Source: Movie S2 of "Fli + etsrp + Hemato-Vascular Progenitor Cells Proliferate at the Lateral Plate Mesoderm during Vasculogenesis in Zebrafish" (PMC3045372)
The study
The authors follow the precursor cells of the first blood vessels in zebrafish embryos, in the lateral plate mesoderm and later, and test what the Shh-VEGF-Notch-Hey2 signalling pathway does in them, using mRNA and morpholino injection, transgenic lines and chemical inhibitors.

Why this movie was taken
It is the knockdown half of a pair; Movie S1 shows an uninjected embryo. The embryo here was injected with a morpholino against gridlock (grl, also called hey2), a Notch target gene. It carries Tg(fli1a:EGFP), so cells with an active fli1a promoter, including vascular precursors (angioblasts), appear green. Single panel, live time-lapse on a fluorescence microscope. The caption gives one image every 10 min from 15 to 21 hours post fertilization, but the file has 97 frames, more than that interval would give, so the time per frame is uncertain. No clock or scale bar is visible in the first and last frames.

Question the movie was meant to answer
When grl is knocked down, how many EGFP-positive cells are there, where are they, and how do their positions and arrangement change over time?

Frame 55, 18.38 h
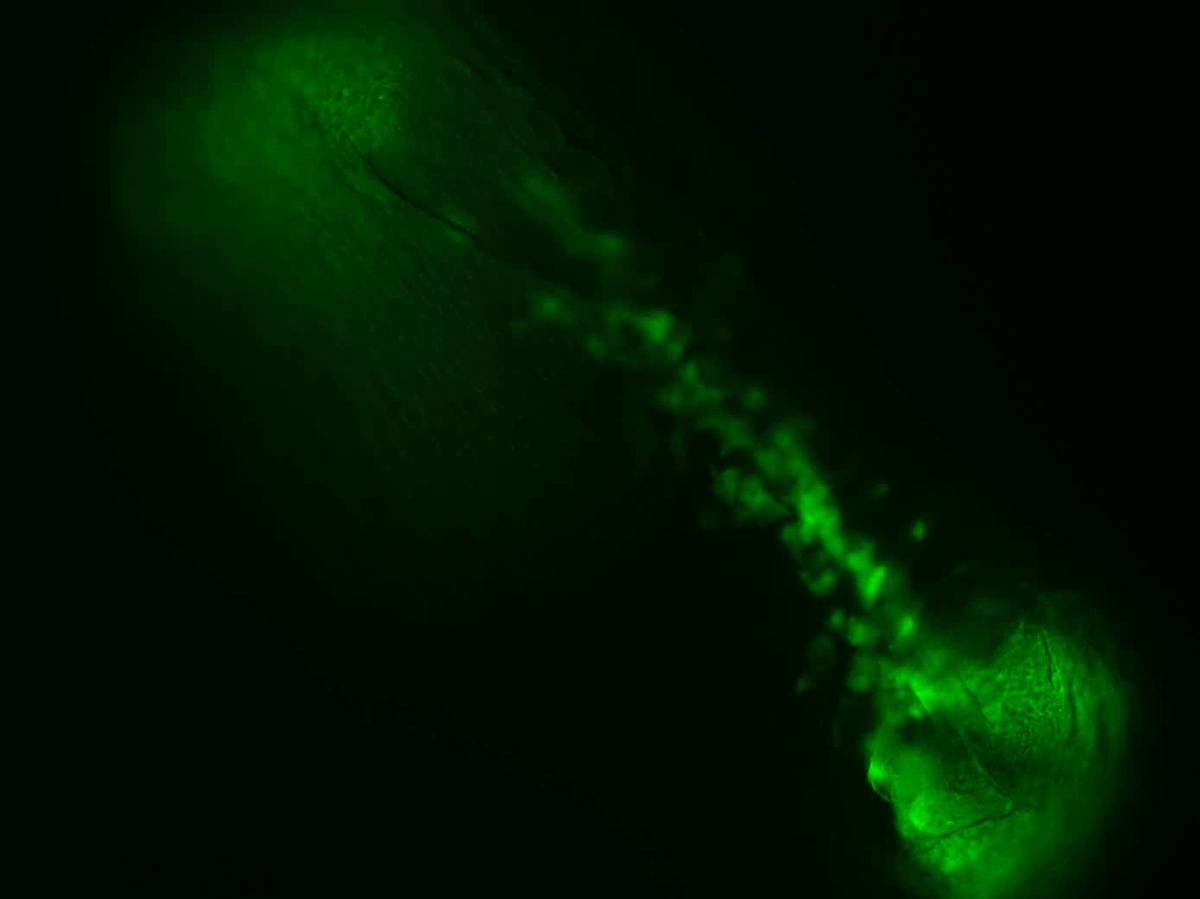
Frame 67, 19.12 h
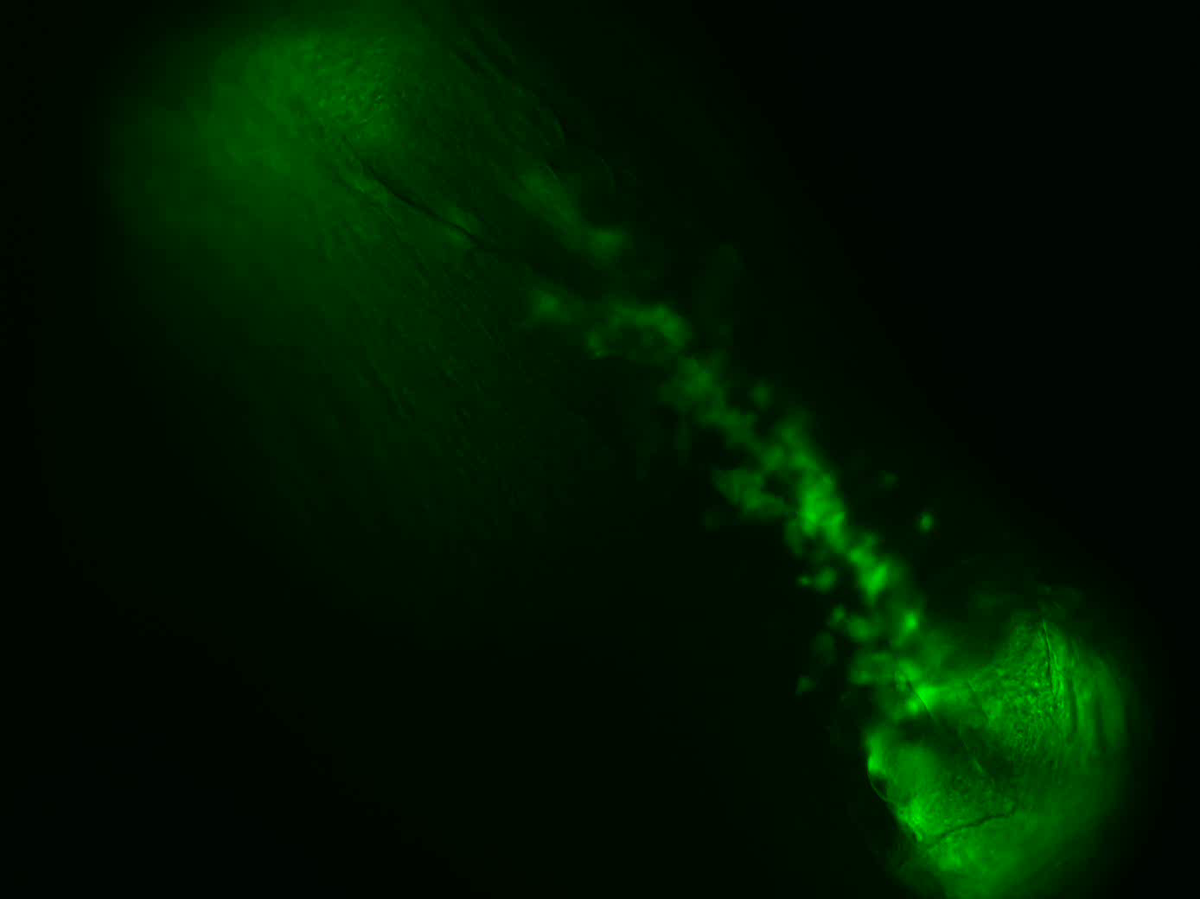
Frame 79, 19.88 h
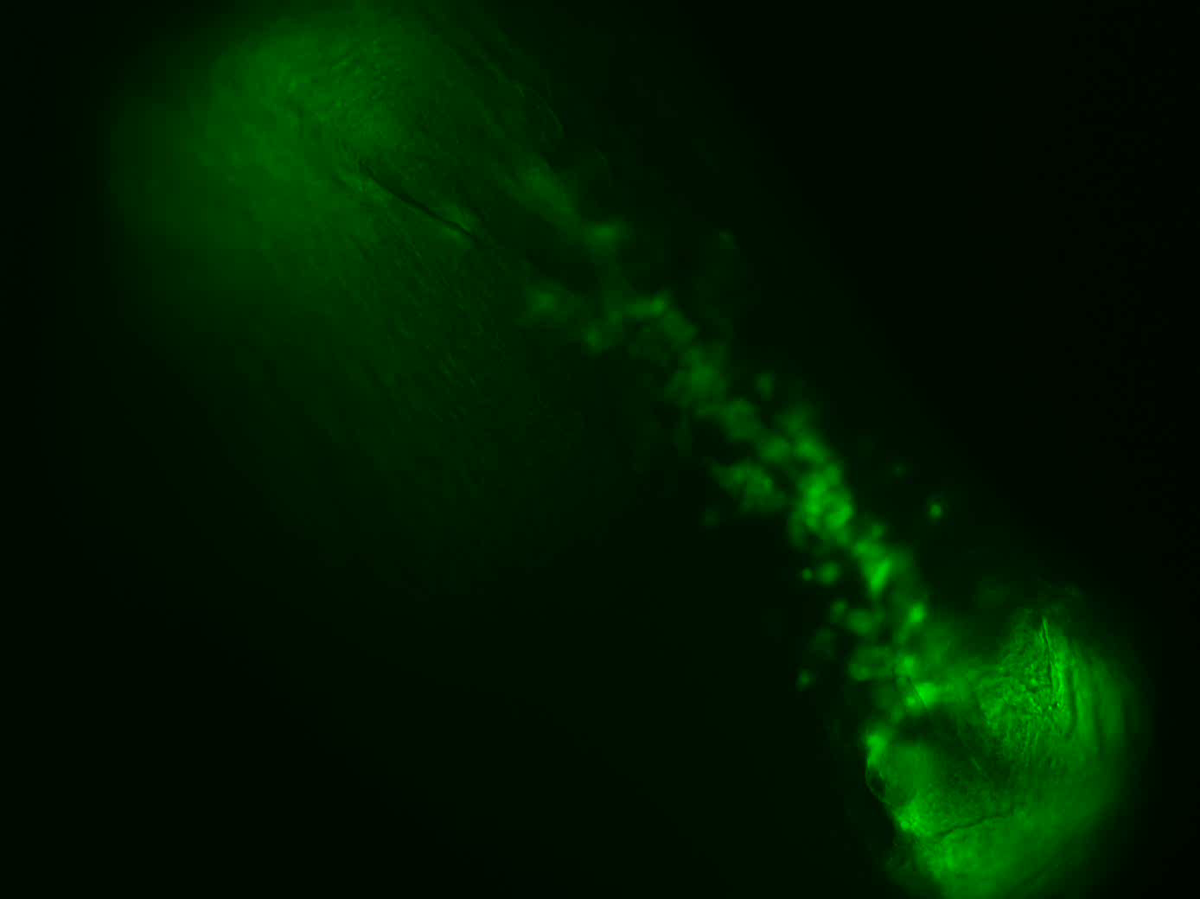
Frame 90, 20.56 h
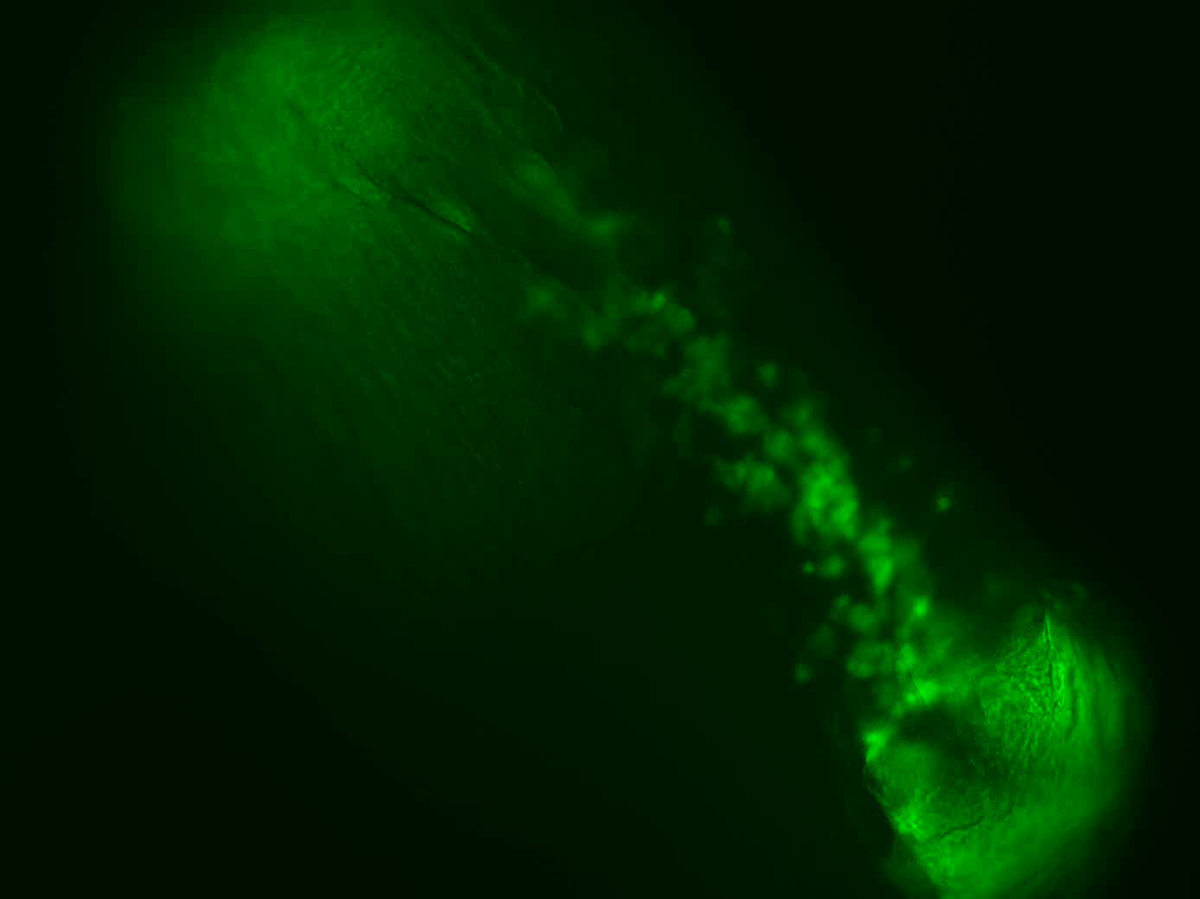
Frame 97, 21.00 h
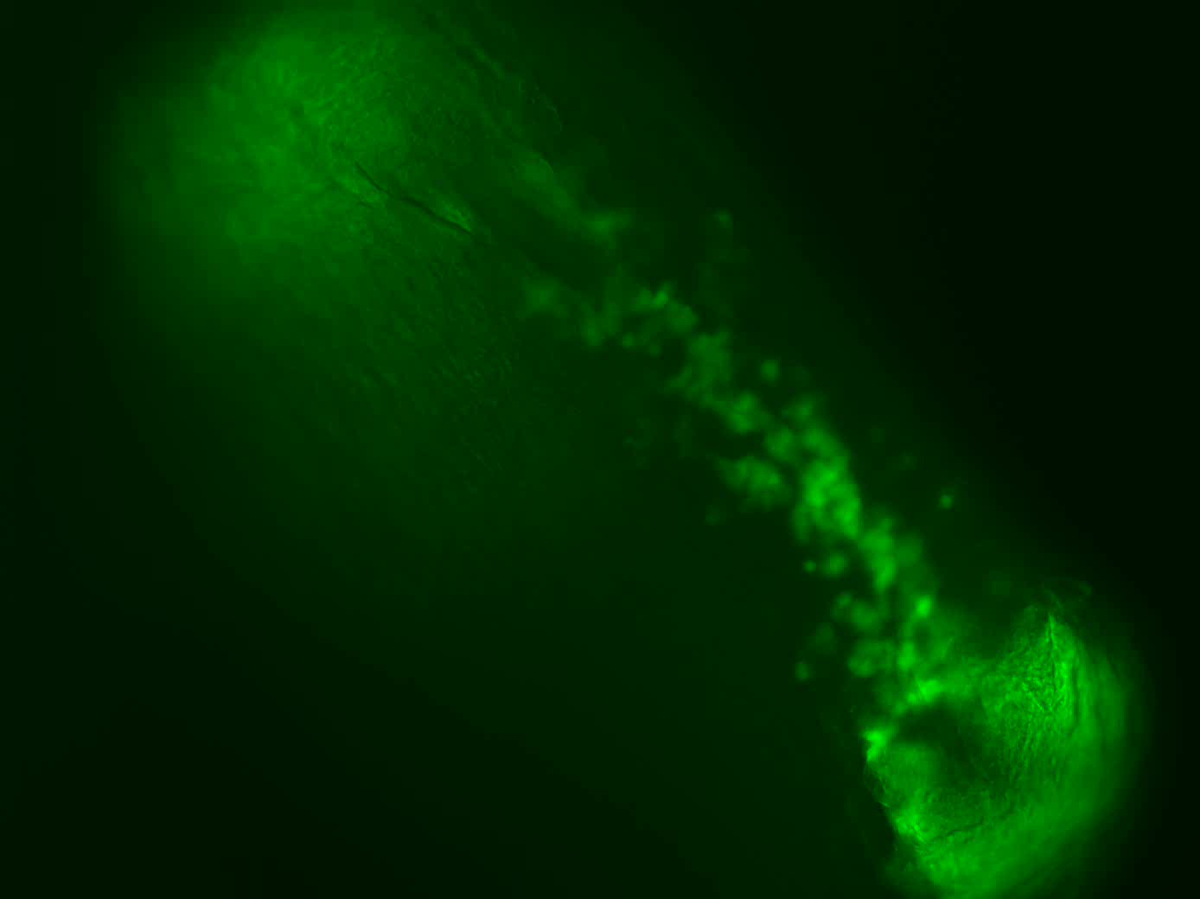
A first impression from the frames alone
The late plateau involves the whole embryo, not only the angioblasts. From about 17.9 h to the end, the cord keeps its layout, and the surface creases over the axis and the outline of the bright end also keep nearly the same place and shape. A healthy embryo over the stated stages should extend its axis and free its tail, and spontaneous movements begin within this window unless an anaesthetic is used. Little of this is visible. The halt may therefore reflect general slowing or death from injection, mounting or light exposure, with loss of Grl in angioblasts only one option. This would remove the plateau and the excluded clusters as clean evidence for a grl migration phenotype.

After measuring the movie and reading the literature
Tissue around the vessel precursors slows too
In the one gridlock-knockdown embryo filmed, the tail end and the surface over the head and yolk slow down along with the vessel precursors, so the late halt cannot be read as a defect of those cells alone; why the embryo slows, and whether this is abnormal, cannot be told from one knockdown and one uninjected embryo.

First the limits. There is one grl-morpholino movie and one uninjected movie. Somites, survival, a control morphant and unilluminated siblings cannot be examined, the frame interval is unknown, and the control offers no usable tissue outside the vascular cells. The cause of the slowing is therefore untested.

What is seen, in 1 of 1 knockdown movie: the tissue around the angioblasts slows as they do. Tail patches moving more than 8 px over 24 frames fall from 33 of 33 tracked (frames 25->49) to 2 of 45 (73->97); surface patches fall from 50 of 54 to 16 of 81. The tracker recovers known shifts within 0.05 px, so the remaining motion is real but very slow. Slowing is smooth from about frame 13, with half-lives of 9 (tail), 12 (surface) and 14 frames (cord). Frame 47 is no onset.

One part of the first observation fails. The cord keeps its layout but not its place: 61 of 66 patches still move more than 8 px in frames 73->97, mostly as a shift of about 19 px across the axis over frames 49-97, and its speed rises again after frame 53. Internal rearrangement is small, 0.24 px/frame. Complete arrest or death is not shown.

The uninjected embryo still remodels its caudal ring at the end (53 of 67 patches) and forms strands in the cord. But it slows too, its late cord displacement is close to the knockdown's (15.4 against 13.4 px), and the tail regions compared are not the same kind of tissue. The contrast between embryos is suggestive only.

That the plateau is not specific to angioblasts is likely (about 0.8). That it is abnormal general slowing is my best explanation, at about 0.5; normal completion of convergence in a mounted embryo is the main rival (0.27). Dependence of angioblast migration on somite morphogenesis (PMC8863375) makes the coupling unsurprising.

The passages read in the paper do not report the plateau. Fig 3A resembles frames 19-22, before it, and the other grl-morphant data in Figs 3 and 5 are at 10 somites, so the cell-number claim is not overturned. Only late frames used for 'mispatterned assembly' lose force. Fig S3 stages a control morpholino but not grl; later work with this reporter did stage morphants (PMC4468421).

This is a caution about controls, of a familiar kind. Filming grl and control morphants alike, with brightfield somite counts and unilluminated siblings, would settle it.

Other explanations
1. Normal end of convergence in a mounted embryo (about 0.27). For: S1 also slows (ring 31.9 to 16.6 px, cord 27.8 to 15.4 px per 24 frames); S2 starts at a younger-looking stage; at the fifth somite level migration is largely complete by 18 somites. Against: S1 ring stays well above the S2 tail, and the S2 cord remains loose clusters.
2. Time base (about 0.1). 97 and 72 frames where 10 min over 6 h gives about 37; a shortened interval within S2 would slow all regions alike. Against: the cord speeds up after frame 53 while tail and surface do not. It cannot be excluded, and px/frame cannot be turned into px/h.
3. Grl knockdown stops angioblasts in an otherwise normally developing embryo (about 0.08). For: clusters beside the cord stay out of it. Against: tail and surface slow at least as early and further.
4. Imaging artefact such as focus loss or compression (about 0.03). Against: injected shifts are recovered in all three regions and cord drift is seen in the same frames.

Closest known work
PMC8863375 (opened), nearest: angioblast midline migration depends on somite maturation and notochord-endoderm separation. Same: angioblast progress is tied to surrounding tissue. Differs: RA, tbx16 and noto perturbations with cross-sections.
PMC4468421 (opened): fli1a:EGFP time-lapse 12.5-16 hpf; morphants staged at 16-17 somites to rule out developmental delay. Same: reporter, assay, and the concern about delay. Differs: it includes the staging missing here, and its stalled aplnra/b morphant cells keep minor movements and filopodia.
PMC4526548 (opened): tricaine immobilisation can delay embryos; twitching starts at about 18 hpf. Same: filming conditions can slow development. Differs: no angioblasts.
PMC3111810 (abstract only): morpholinos can cause p53-dependent apoptosis. Lead only.
What is left as new: only the measurement that, in this one published movie, the surrounding tissue slows with the cord.

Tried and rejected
- First tracking script returned nothing; rerun at half resolution.
- An earlier statement of mine that late speeds sit near the tracking floor was wrong: the floor is 0.05-0.07 px per comparison.
- Earlier reliance on S1 as a clear contrast was narrowed: cords end with similar displacement.
- Tail extension as a health sign: S1's caudal end hardly translates either (median -6 to +4 px per 24 frames after frame 25).
- Twitching: no large jumps in global shift late in either movie; sampling too sparse to judge.
- Cell rounding: S2 0.51 to 0.59, S1 about 0.45 to 0.35; too small.
- Rising haze in S2 (yolk region 12 to 39): confounded by probable rescaling.
- S1 surface flow: untrackable at first and after averaging.
- Literature searches on light damage and on grl/hey2 angioblasts gave no direct match.

